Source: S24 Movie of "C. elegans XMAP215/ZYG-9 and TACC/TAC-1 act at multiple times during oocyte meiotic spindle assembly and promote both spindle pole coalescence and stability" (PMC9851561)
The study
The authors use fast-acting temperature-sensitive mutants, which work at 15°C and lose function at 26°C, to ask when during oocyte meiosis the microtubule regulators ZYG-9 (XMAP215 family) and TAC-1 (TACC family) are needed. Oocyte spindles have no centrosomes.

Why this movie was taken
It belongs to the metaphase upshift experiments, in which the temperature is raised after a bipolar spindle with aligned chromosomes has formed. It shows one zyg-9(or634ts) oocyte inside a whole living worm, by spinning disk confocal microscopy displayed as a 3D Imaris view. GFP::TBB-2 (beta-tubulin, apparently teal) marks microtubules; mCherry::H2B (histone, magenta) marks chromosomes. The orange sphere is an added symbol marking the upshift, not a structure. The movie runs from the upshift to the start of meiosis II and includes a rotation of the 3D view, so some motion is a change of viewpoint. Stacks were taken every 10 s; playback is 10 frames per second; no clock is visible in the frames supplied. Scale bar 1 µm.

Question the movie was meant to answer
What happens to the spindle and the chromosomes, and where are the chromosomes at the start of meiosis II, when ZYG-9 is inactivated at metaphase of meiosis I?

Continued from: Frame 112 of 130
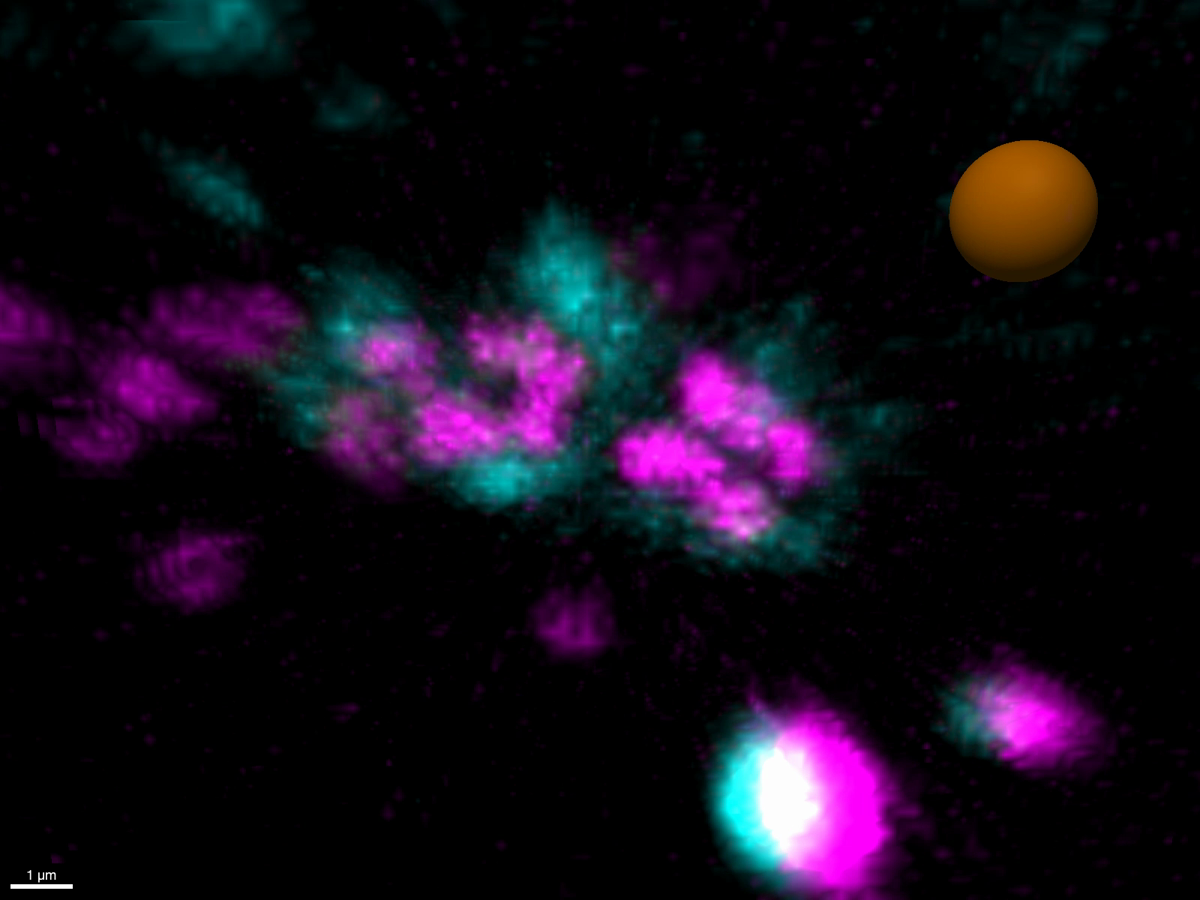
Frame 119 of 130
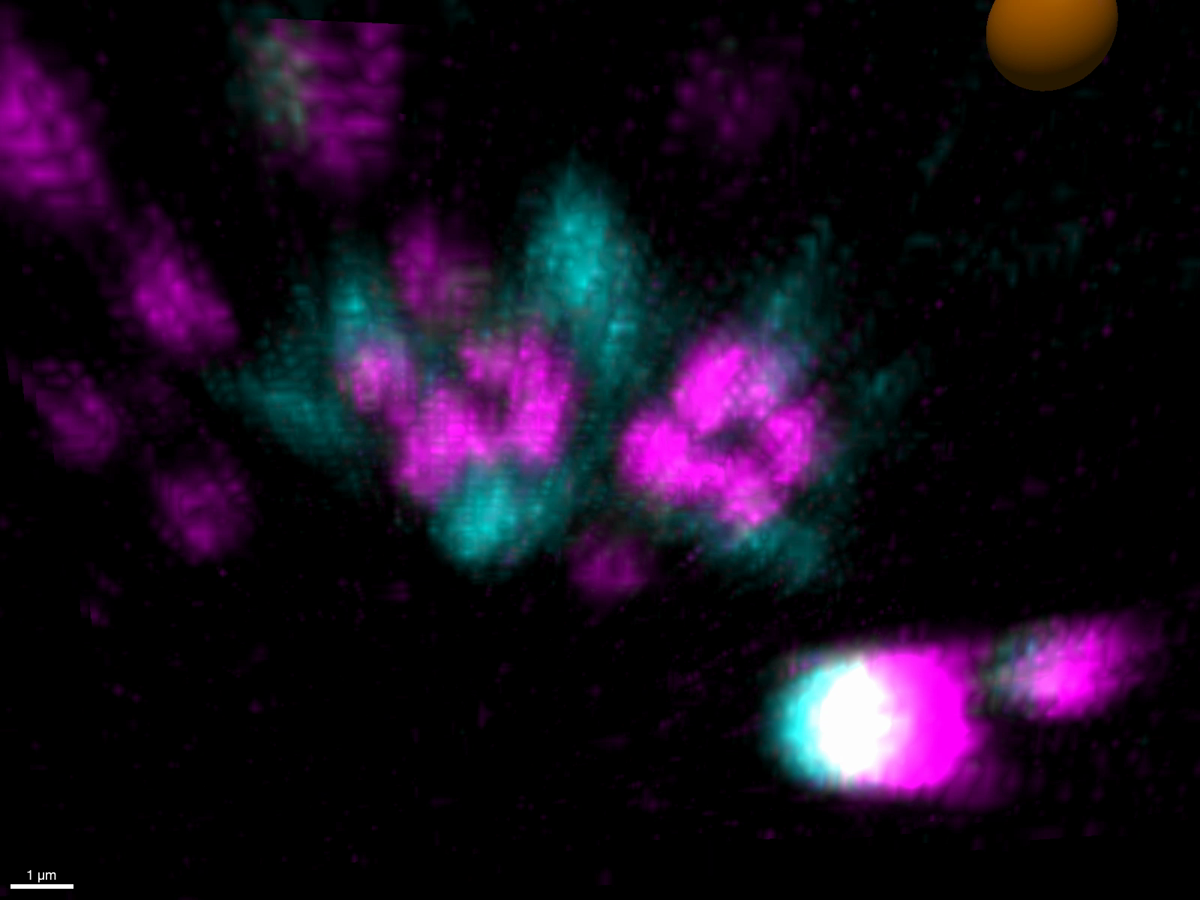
The oocyte probably does nothing new here: this stretch looks like the planned rotation of the view, since the added sphere, the nuclei and the bright bodies sweep smoothly past the spindle region while each chromosome set keeps its lobes. The changing tubulin outline is therefore not evidence of further microtubule assembly.

The new angle does clarify the arrangement. The two sets barely shift relative to each other and stay about 4 µm apart, so they lie at similar depth and are truly close neighbours. GFP::TBB-2 still flanks both, with dense masses above and below the more lobed set and fainter tubulin around the other. This strengthens the view that both sets remain in the oocyte and are recruiting meiosis II microtubules, probably because polar body extrusion failed, although no membrane is labelled. The dim clump beside the outer set slides across and clear of it, so it lies at another depth and is probably a separate nucleus.

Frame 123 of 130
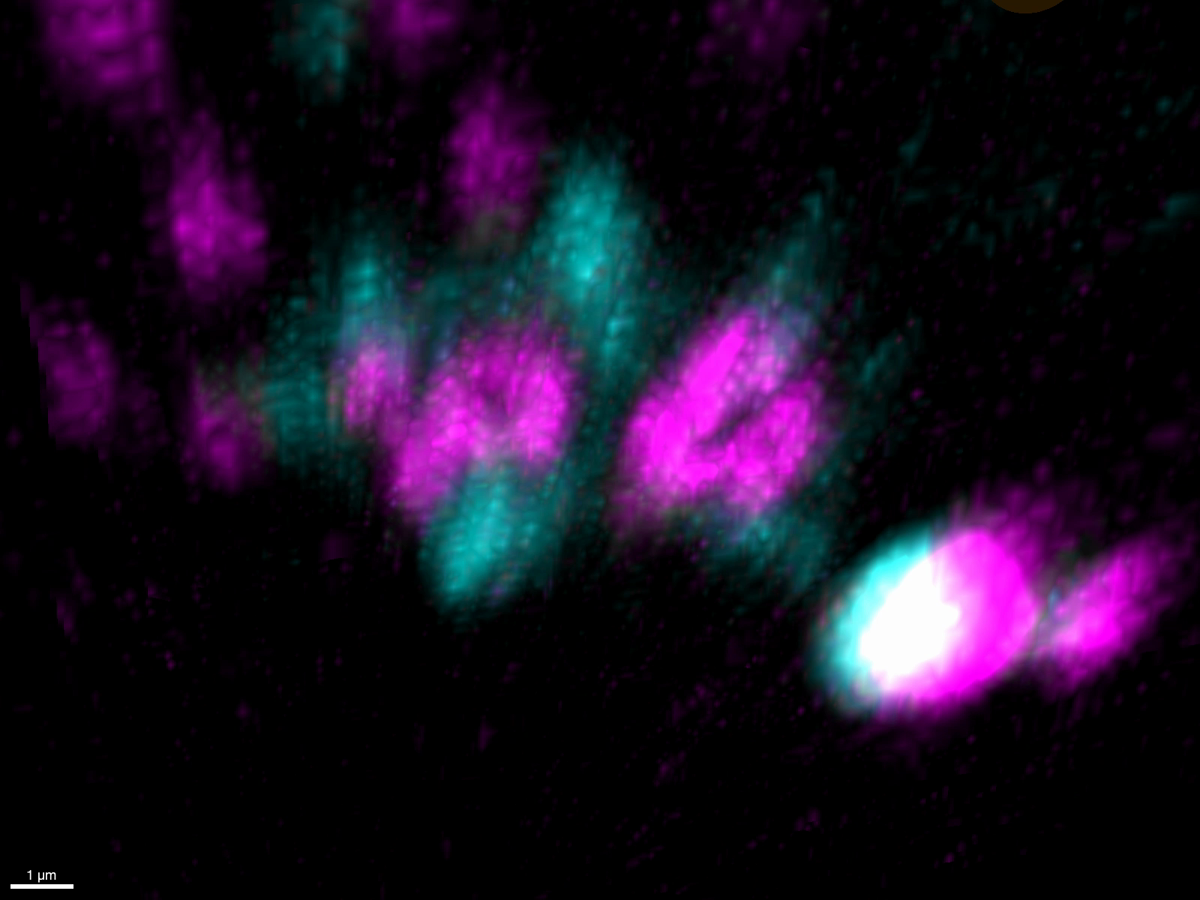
The oocyte itself probably does nothing new here. The view is still rotating, so the stretching and narrowing of its chromosome sets and microtubules need not be real movement. The sets keep their spacing of just under 4 µm from this angle too, strengthening the case that both remain close together as meiosis II begins.

The changing angle helps sort the scattered histone signal. Several dim bodies slide past the sets, one going from below the more compact set to overlapping its edge, so they lie at other depths and are probably separate nuclei. A small clump beside the other set instead keeps its place and its GFP::TBB-2 covering, so it is probably an oocyte chromosome lying slightly apart from that set.

Two dense tubulin masses still lie on opposite sides of that set. They could be early meiosis II poles, but both are broad. Failed polar body extrusion remains the likely explanation, without a membrane marker to confirm it.

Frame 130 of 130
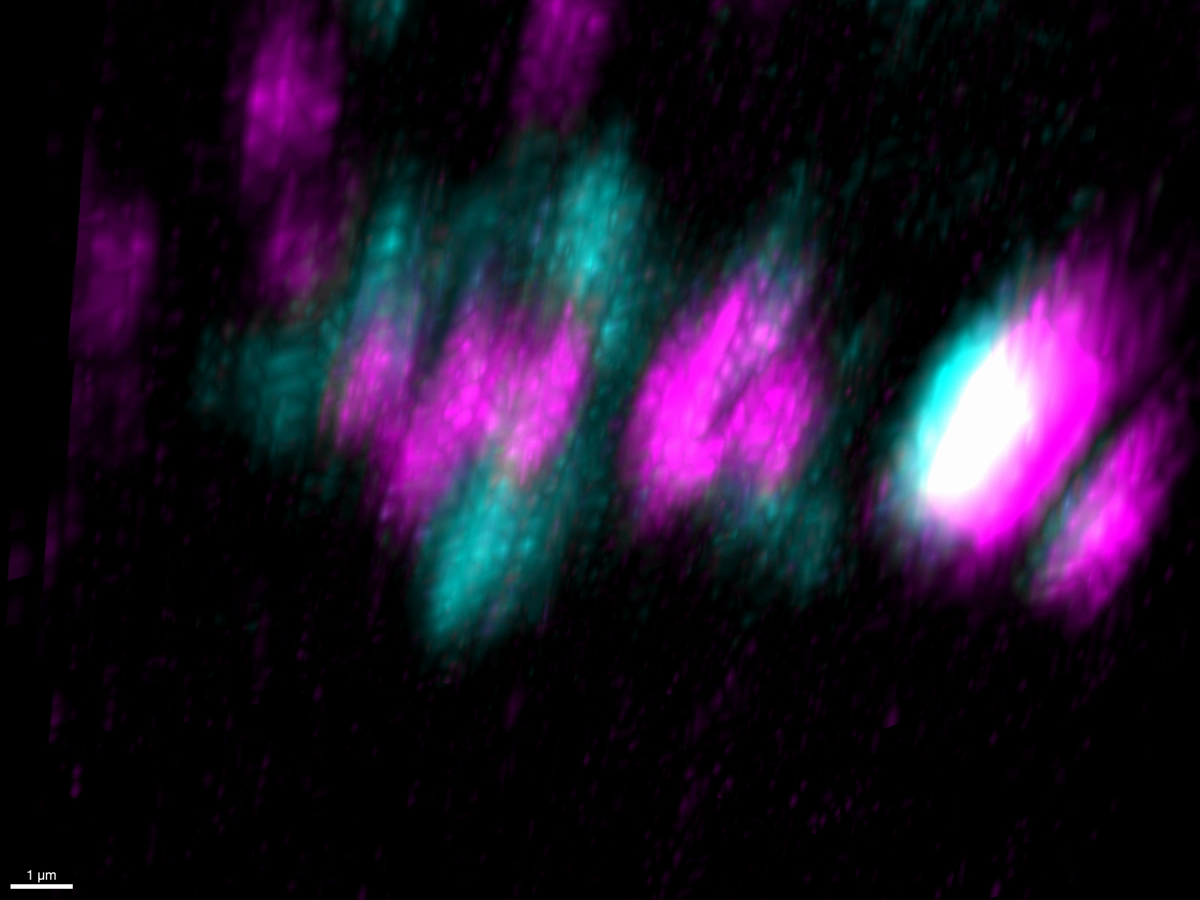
The oocyte ends the movie with both chromosome sets still about 3.6 µm apart and still flanked by microtubules. The view keeps rotating, so the apparent stretching of both sets need not be real; the intense neighbouring body and the dim nuclei swing past the sets, confirming that they lie at other depths. The small clump beside the more lobed set again holds its place between GFP::TBB-2 patches, supporting its reading as an oocyte chromosome set slightly apart. The full turn, roughly 70°, leaves the spacing of the sets almost unchanged, so it is their true distance. Their earlier 6.6 µm was a minimum, because depth can only hide distance; the retreat was therefore real movement and not a tilt.

Together, the frames suggest that losing ZYG-9 at metaphase disturbed pole organisation without blocking anaphase: the sets parted to nearly 7 µm, then came back. With poorly organised poles, a late central array or poor spindle orientation, one set was probably never sealed into a polar body, leaving both to recruit meiosis II microtubules and an egg likely to carry excess maternal chromosomes. The more compact set has less tubulin, so without a membrane marker a partly extruded set cannot be excluded. The broad tubulin masses do not yet form a clear bipolar spindle.

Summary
C. elegans* oocytes build meiotic spindles without centrosomes, so microtubules gathered around chromosomes must be held in two poles. This oocyte began with two GFP::TBB-2 masses flanking unseparated chromosomes. Times assume 10 s per frame before the final rotation. In the first 2 min after ZYG-9 upshift one mass trailed an extra arm and one chromosome strayed into the other mass. Until about 5.5 min tubulin was uneven and chromosomes were scattered, although a weaker second side persisted and then refilled. At about 6–7.5 min the spindle compacted, as control spindles also do. From about 8 min the chromatin parted into two masses, probably anaphase I, while about 85% of spindle tubulin disappeared. The centres were only 2.7 µm apart by 10.5 min, 5.5 µm by 13 min and about 6.7 µm by 15 min; a central microtubule array formed only at about 15–16 min. By 17.5 min the sets had returned to about 4 µm, and by 18.5 min tubulin was building around both, probably starting meiosis II. The last frames rotate the view and show that the sets are truly about 3.6 µm apart.

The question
The movie answers this partly. After upshift the spindle became lopsided and poorly focused (frames 5–33), but bipolarity was not clearly lost: a second side persisted, and the chromosomes later parted roughly along the line between the two sides. They separated (frames 47–90), then moved back together (frames 97–106). At the start of meiosis II two sets lie about 3.6 µm apart, both loosened into individual chromosomes and both associated with microtubules (frames 106–130). This suggests that polar body extrusion failed and both sets stayed in the oocyte. Without a membrane marker, a partly extruded set remains possible. One oocyte, even beside control movies of the same study, cannot establish that ZYG-9 loss caused each change.

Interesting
1. The sets retreated from about 6.6 to 3.6 µm (frames 97–112) as the tubulin between them shortened into a wedge and declined. Confidence in the retreat is high, because the final rotation gives the true spacing and the earlier distance was a minimum; confidence in its cause is low. A polar body may have begun to form and then regressed, as furrows can after katanin loss (PMC7571700), or microtubules may have drawn the sets together. Imaging membrane and myosin, or cutting the wedge with a laser, could separate these.

2. The central array appeared in the wrong order. Tubulin between the sets was faint when they first parted (frame 63), almost absent from much of the gap at 5.5 µm (frame 80), and continuous only after separation had stalled (frame 97). Two control oocytes of the same study fill the gap from the start and thin it later. Central microtubules are thought to drive this separation (PMC5684144), so it is unclear what moved the sets here. Delayed central assembly could weaken furrow guidance. Confidence is moderate for the order, because depth can hide microtubules, and low for the link to extrusion. Imaging a central-spindle marker such as AIR-2, or CLS-2, in more oocytes upshifted at metaphase with matched controls would test it.

3. The more lobed set carries about 1.6 times as much tubulin as the compact set (frame 112), and denser masses on two sides (frame 130). The sets may differ in access to tubulin or in their distance from the cortex, or one may be partly enclosed. Confidence is moderate for the difference and low for the reason. Membrane labelling and tubulin photobleaching could test exchange with oocyte cytoplasm.

